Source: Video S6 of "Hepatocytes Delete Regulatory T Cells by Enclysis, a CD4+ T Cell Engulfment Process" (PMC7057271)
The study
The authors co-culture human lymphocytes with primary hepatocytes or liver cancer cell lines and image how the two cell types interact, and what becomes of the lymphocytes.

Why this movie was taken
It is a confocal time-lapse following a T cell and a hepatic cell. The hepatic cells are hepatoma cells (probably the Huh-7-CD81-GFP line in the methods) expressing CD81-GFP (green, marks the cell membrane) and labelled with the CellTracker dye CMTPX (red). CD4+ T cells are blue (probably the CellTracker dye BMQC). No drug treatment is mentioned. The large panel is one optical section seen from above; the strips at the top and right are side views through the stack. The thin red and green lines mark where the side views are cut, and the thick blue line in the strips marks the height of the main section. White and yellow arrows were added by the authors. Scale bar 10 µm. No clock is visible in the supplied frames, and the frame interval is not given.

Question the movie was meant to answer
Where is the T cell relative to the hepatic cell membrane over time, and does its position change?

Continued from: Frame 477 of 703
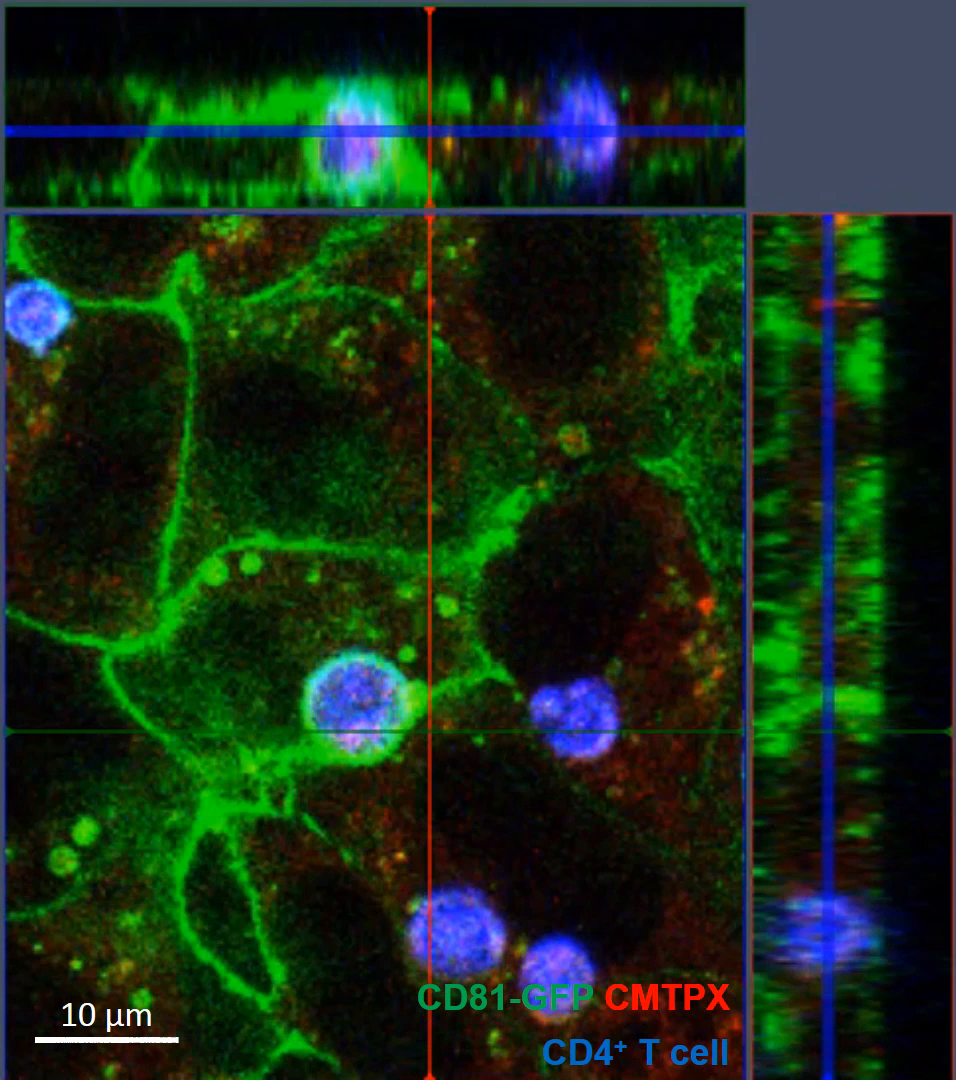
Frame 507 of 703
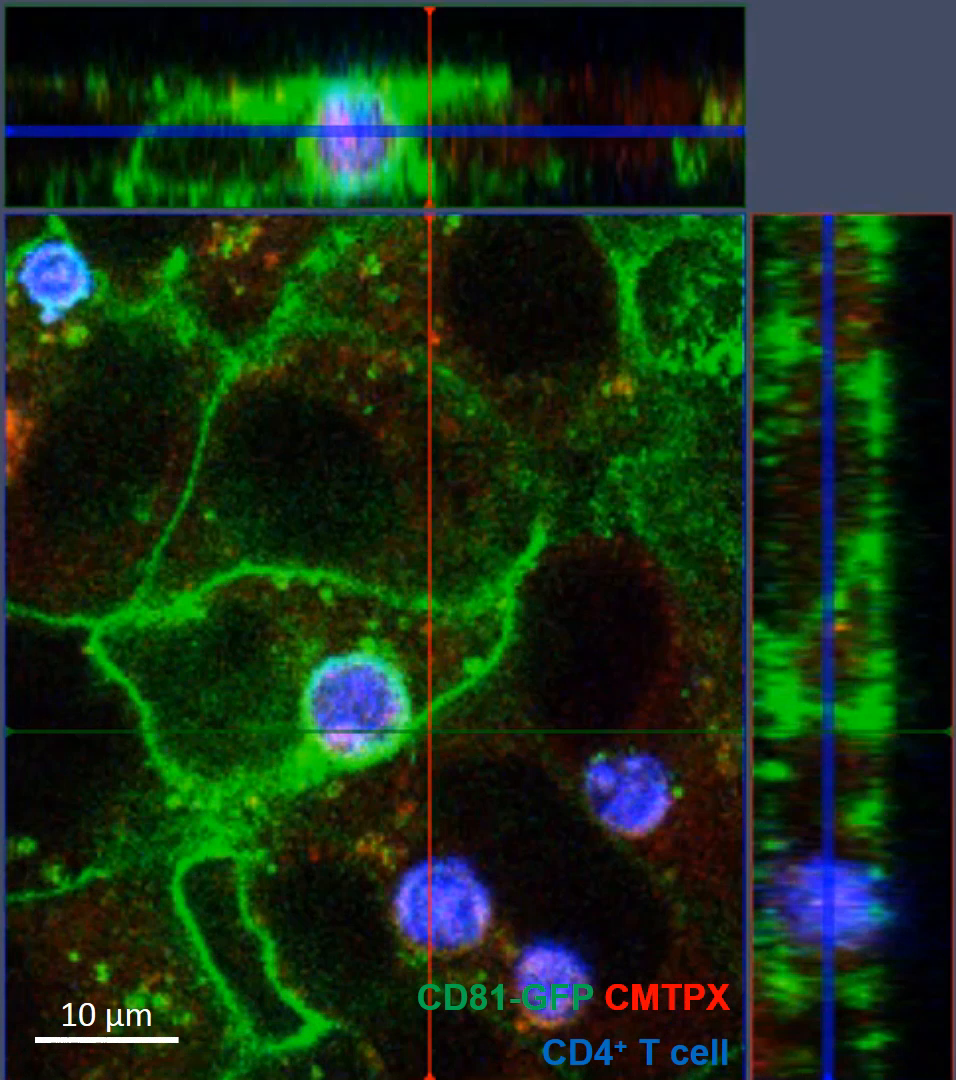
The hepatoma host keeps the CD4+ T cell enclosed and nearly stationary while its outer border remodels, so the compartment holds its place despite considerable movement around it. The CD81-GFP ring stays about 7 µm across, the T cell remains whole, and the side cut still shows host membrane above and below; contact with the lower border persists. On the side facing the travelling T cell, the host absorbs its spike and thick edge into one smooth, thin border, probably by unfolding membrane. Its roof now extends several micrometres farther in the side cut, suggesting an overhang.

The travelling T cell moves about 6 µm away in steps, opposite to the lower pair's drift. The neighbouring nucleus shifts about 5 µm the same way, so the T cell may be partly carried by that cell rather than crawling. A few CD81-positive puncta appear beside it, but no ring.

CD81-positive spots briefly appear inside the loop, favouring a thin cellular lobe over an empty gap; its ladder-like strands then disappear.

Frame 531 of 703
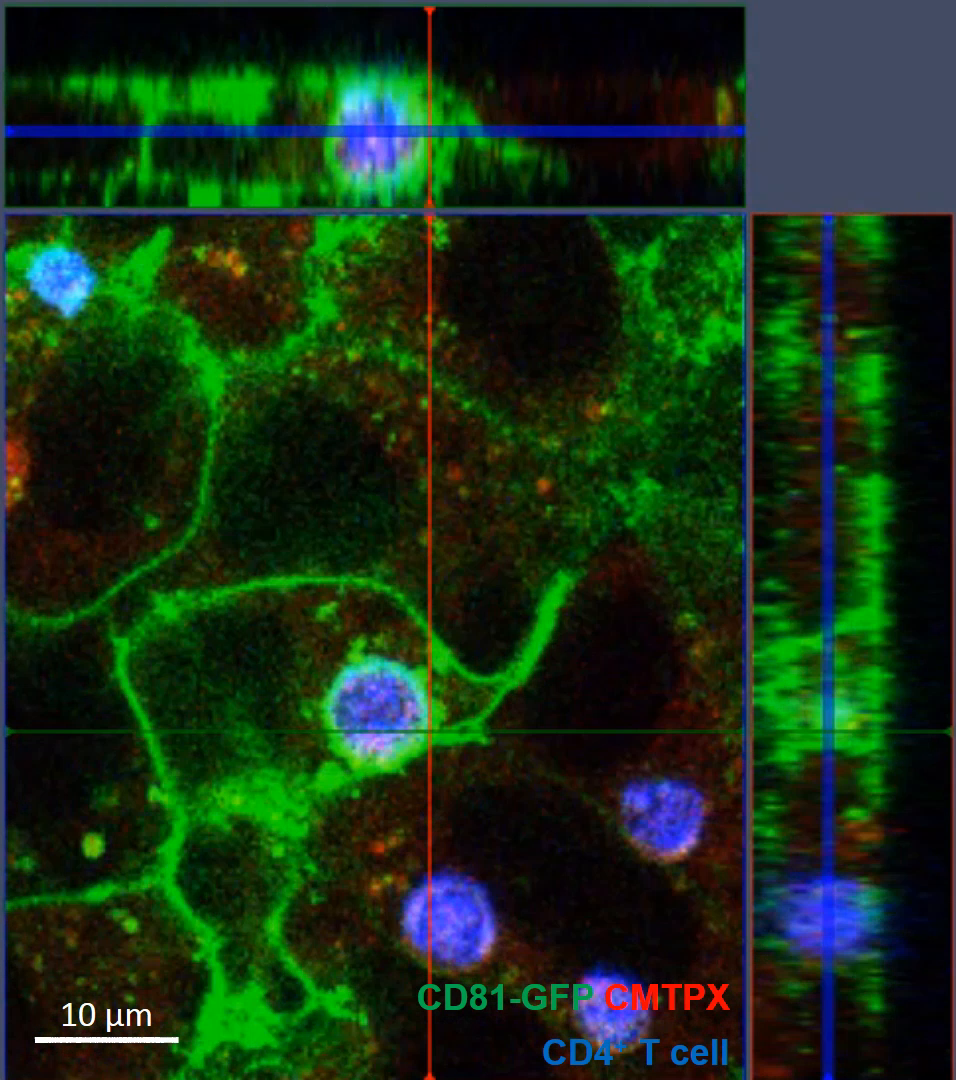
The hepatoma host keeps the CD4+ T cell enclosed while it gives up territory at the end facing its neighbours. Its nuclear-side border buckles inward and a neighbour's dark lobe fills the dent, leaving the host a narrow tip with a thick CD81-GFP band beyond it, probably doubled membrane between neighbours. In the side cut, the roof overhang I noted has been replaced by an edge sloping down from the compartment, so this end is retracting in depth too.

The enclosed T cell moves only about 1.5 µm, partly with the sheet, and stays whole in its 7 µm ring. CD81 puncta gather against the ring, possibly exchanging membrane, though no fusion is resolved. The ring still merges with the host's lower border.

The lower T-cell pair separates, from about 9 to 13 µm between centres, so their long association was not fixed adhesion. The travelling T cell shifts about 3 µm, and all three stay unringed. The loop broadens near the host, its dim internal GFP favouring a thin lobe, while membrane gathers at its far end.

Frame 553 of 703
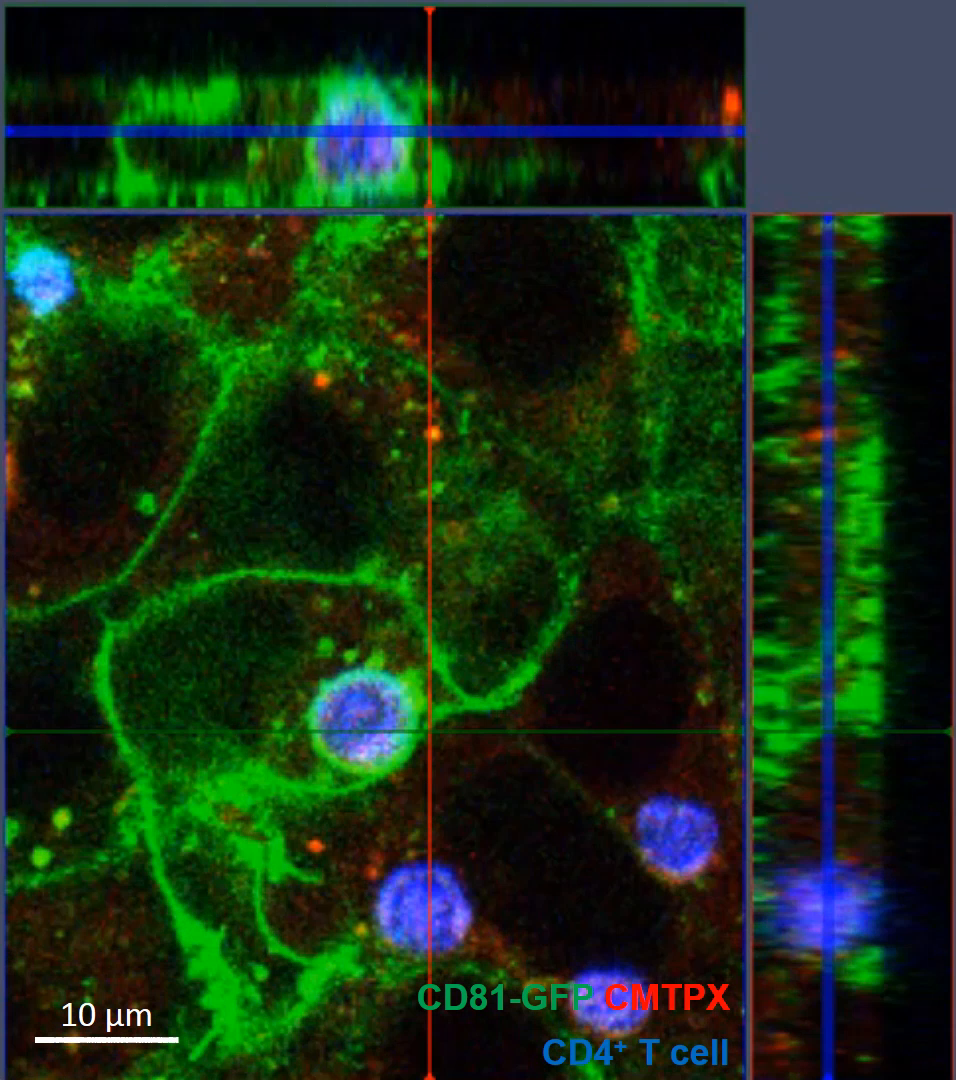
The hepatoma host draws its end in around the compartment, so the enclosed CD4+ T cell now sits at the host's tip. The narrow tip beyond the T cell pinches shut in the first step. By the second, the host's border runs beside the ring, continuing only as a single thinned CD81-GFP band between neighbours. The remaining side cut agrees: the sloping edge beyond the compartment is gone. The opposite border shifts 1–2 µm outward, but the surrounding sheet drifts nearly 1 µm the same way, so there is little sign that cytoplasm is squeezed to that side.

The compartment moves about 1.2 µm, mostly with the same drift, and stays near 7.5 µm, with membrane above and below and the T cell intact. It has therefore ended up at the tip because the host's edge withdrew to it, and not because it travelled there. The ring still merges with the lower border, so full separation there is unproven.

The CD81-rich corner gathers into a star, then frays into strands as the loop's side wall curls and partly opens, as either contact folds or an unstable lobe could do. The lower T-cell pair separates further, to about 14.5 µm, and the travelling cell moves about 1.7 µm; all remain unringed.

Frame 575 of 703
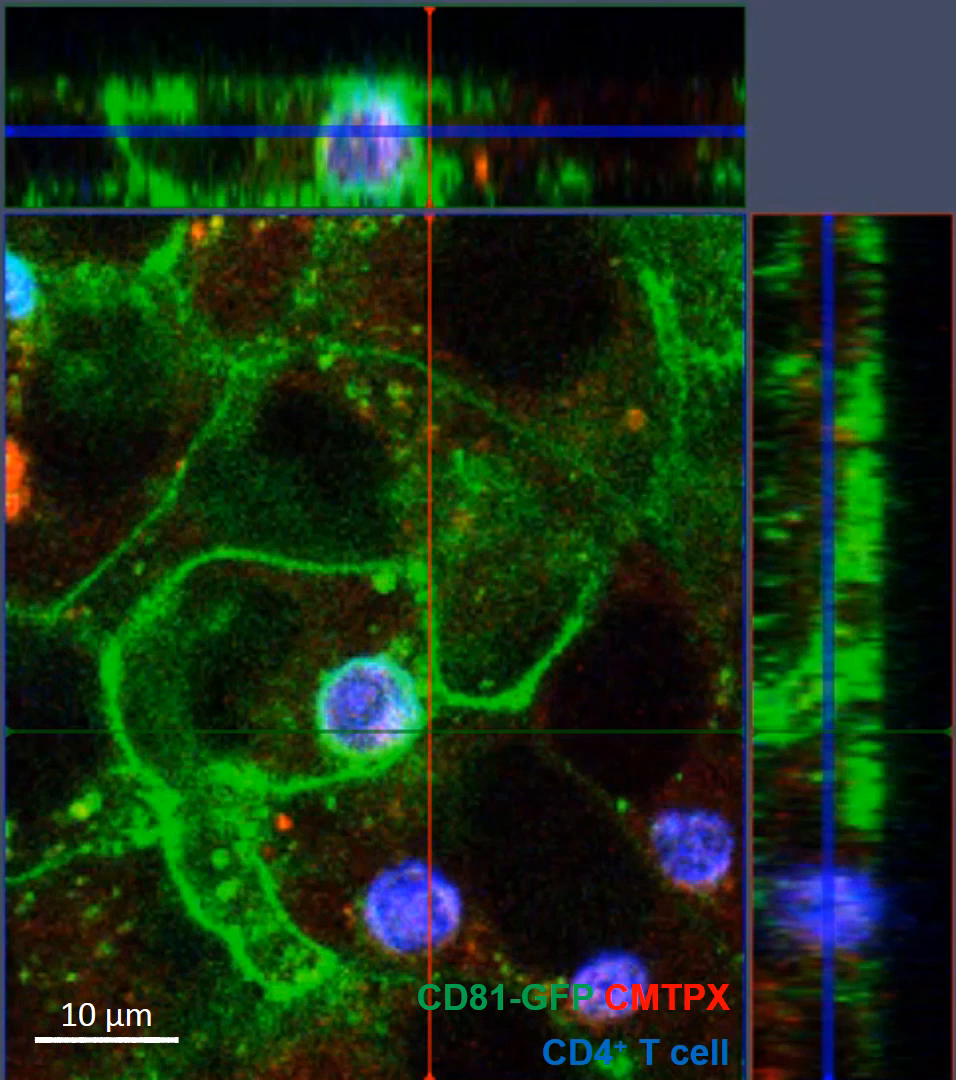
The hepatoma host keeps the CD4+ T cell enclosed while pulling its CD81-rich corner into a filled, vesicle-containing process. The open, frayed loop first gathers back toward the host and closes into a U. In the next step it becomes a tongue about 5 by 15 µm, several micrometres shorter, with CD81 vesicles and diffuse GFP between its walls. That favours a cytoplasm-filled lobe of the host over contact folds, and it contains no T cell.

The enclosed T cell moves only about 1 µm, and its ring stays near 7 µm. CD81-rich bodies briefly stack between ring and host border, then mostly disappear, perhaps through trafficking or a shift out of focus. The ring's contact with the lower border narrows mainly to the host's tip, further supporting separation, and dye shows no breakup.

In depth, faint CD81-GFP returns over the neighbouring cytoplasm, either a thin host overhang or that neighbour's own upper membrane. The lower pair stops separating, the travelling cell shifts about 1.4 µm, and none gains a ring.

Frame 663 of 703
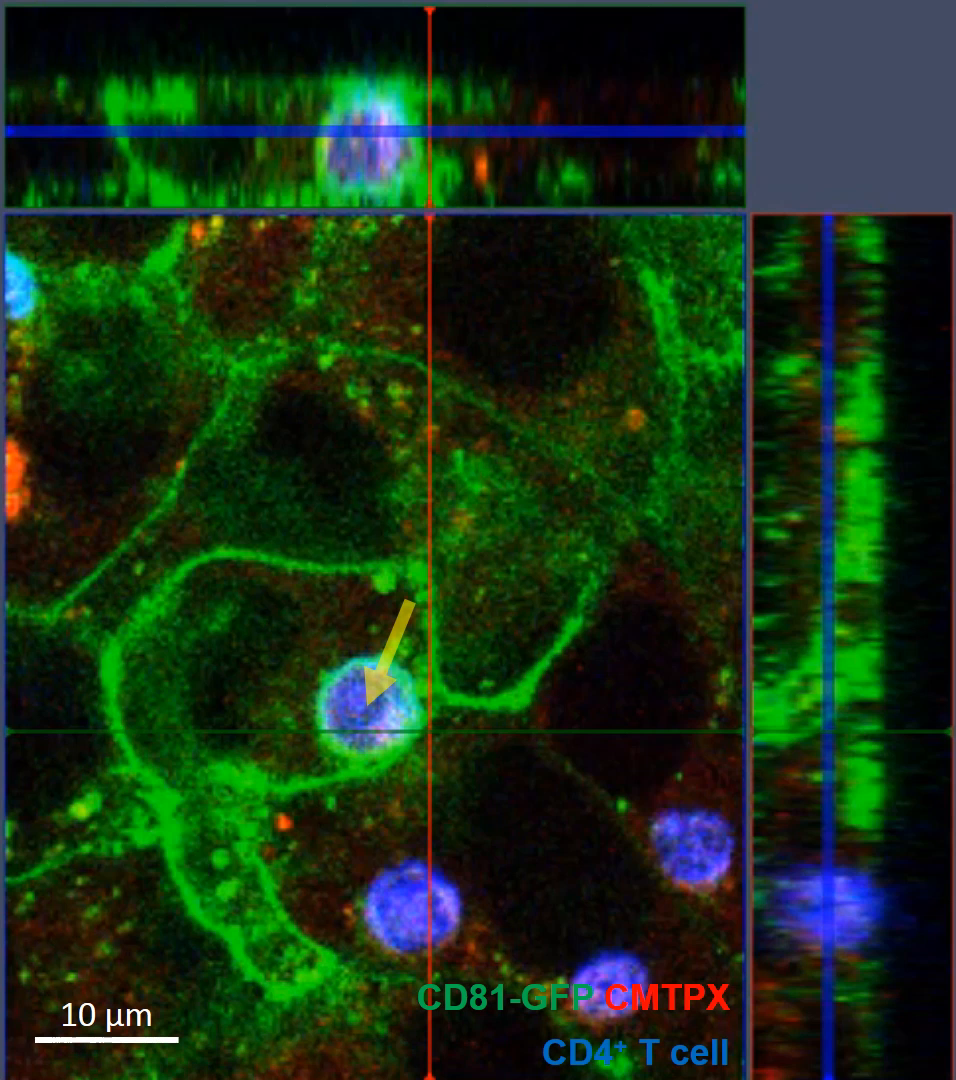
The cells do not change over this interval. The CD4+ T cells, the CD81-GFP borders and even the small hepatic vesicles match in fine detail, so this is almost certainly one final time point being held, and it says nothing about whether the enclosed T cell has settled or for how long.

The authors' arrow now fades in over that T cell, in the same hepatoma cell they marked at the start, when this section showed no T cell there. That supports my guess that the first arrow marked where a T cell would matter later. The T cell has therefore gone from not visible in this plane to lying inside the host's outline, whole and about 6 µm across, with CD81-GFP around it in plan and in the side cut. This best fits internalisation into a vacuole of hepatic membrane. The entry itself was not seen, a narrow opening at the host's tip is not fully excluded, and the T cell's eventual fate remains open.

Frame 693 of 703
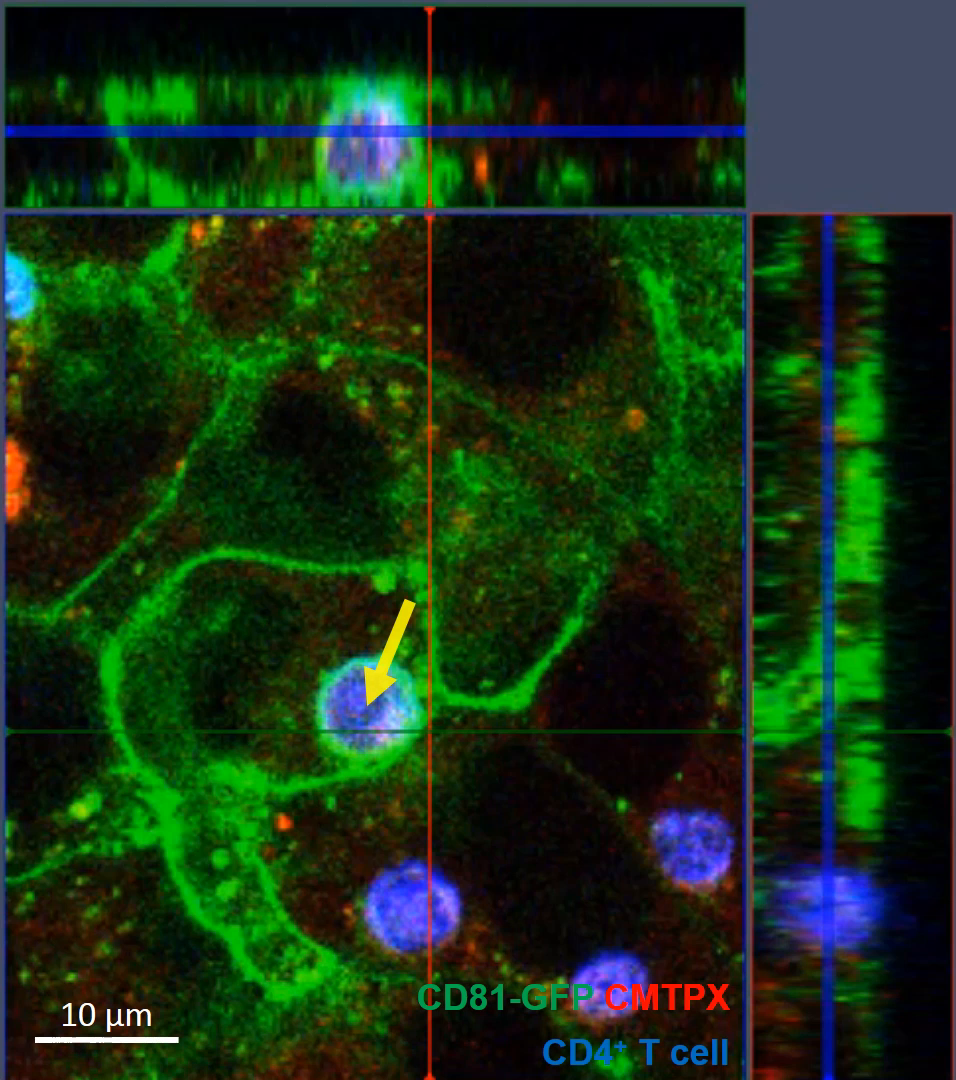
The cells show no change. The T cells, CD81-GFP borders and hepatic vesicles match in fine detail while only the authors' arrow becomes solid, so this is still the same held time point and adds nothing about how long the T cell stays inside or whether it moves.

The held view does allow one comparison. Over its own dye, the enclosed CD4+ T cell carries about half again as much GFP as the nearest unringed T cell, most of it on the side facing the host's tip, but no more CMTPX than that neighbour. Host membrane lying just above and below it could blur into this section and produce the extra GFP, which would fit enclosure. Transfer of host membrane onto the T cell is possible but cannot be separated from blur here, and the CMTPX gives no sign that host cytoplasm has passed into this T cell in particular. Its outline is still round and whole, so there is no sign of digestion. In other work, T cells taken up by hepatocytes were degraded if regulatory and often survived or were released if not [PMC8089374, PMC7247839], and this movie ends before showing which.

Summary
Hepatoma cells form a sheet in which CD81-GFP traces plasma membrane, and CD4+ T cells move within the sheet's depth. At frame 1 the bright hepatoma cell has no T cell inside it in this section. By frames 159–213 it is remodelling its CD81-rich corner, and its nucleus becomes indented, while a T cell migrates past without entering. By frame 243 a T cell lies within the bright cell's outline in a CD81-GFP ring about 10 µm across, probably having come from another depth.

The compartment shrinks, reopens by frame 297, then tightens to about 8 µm by frame 361 and roughly 7 µm by frame 507. Its T cell stays about 6 µm across and whole, and its dye brightens by about half between frames 243 and 457, so dye is not being lost. Meanwhile the host folds, unfolds and retracts its edges, shifting the compartment a few micrometres at a time and withdrawing until it sits at the host's tip by frame 553. The last new state seen is at frame 575; frames 663–693 hold one time point. Frame numbers give order, not real duration.

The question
The T cell's position does change, and the movie answers this partly but well. No T cell is visible at the marked site in frame 1. From frame 243 one lies inside the hepatic outline, ringed by CD81-GFP. Side views show membrane around it from frame 265, also beneath it at frame 403, and it is still enclosed at frame 693. A depth series of the same cells from the study, matching the time point just before frame 361, shows a complete ring at every level and membrane above and below. This best fits internalisation into a vacuole of hepatic membrane. The crossing itself was not seen; in a sibling movie of another field, a host raises a CD81-GFP cup around a T cell on its upper surface and closes over it, so entry from above is plausible here. A small opening where the ring meets the host's border is not excluded, and the T cell's fate is not shown. Neighbours express too little CD81-GFP to place the other T cells.

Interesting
1. The compartment loses its free space while its T cell keeps its size (frames 297–507). Fluid may leave, membrane may be retrieved, or host cortical tension may squeeze it. The shrinkage is clear; its cause is a guess. In other work, vesicles holding non-regulatory T cells in hepatocytes stayed connected to the outside through the endocytic pathway, and uptake did not need RhoA/ROCK [PMC7247839]. Fluid-phase dextran, added before or after enclosure, would test fluid loss and sealing; myosin II inhibition after enclosure would test tension.

2. CD81 vesicles gather near or against the ring (frames 361, 531), which could mean membrane exchange or early maturation. Confidence is low, as no fusion is resolved. In other work, vesicles holding regulatory T cells acidified and degraded them, while other CD4+ T cells often survived [PMC7247839]. Faster imaging with Rab5, Rab7 and LAMP1 reporters plus a pH sensor and a FOXP3 reporter in the T cell would tell.

3. The only T cell with a well-resolved enclosure is in the strongest CD81-GFP expresser. High CD81 could favour uptake, but detection bias is more likely, since faint neighbours would hide a ring. An independent membrane dye, with CD81 knockout and graded re-expression, would separate these.

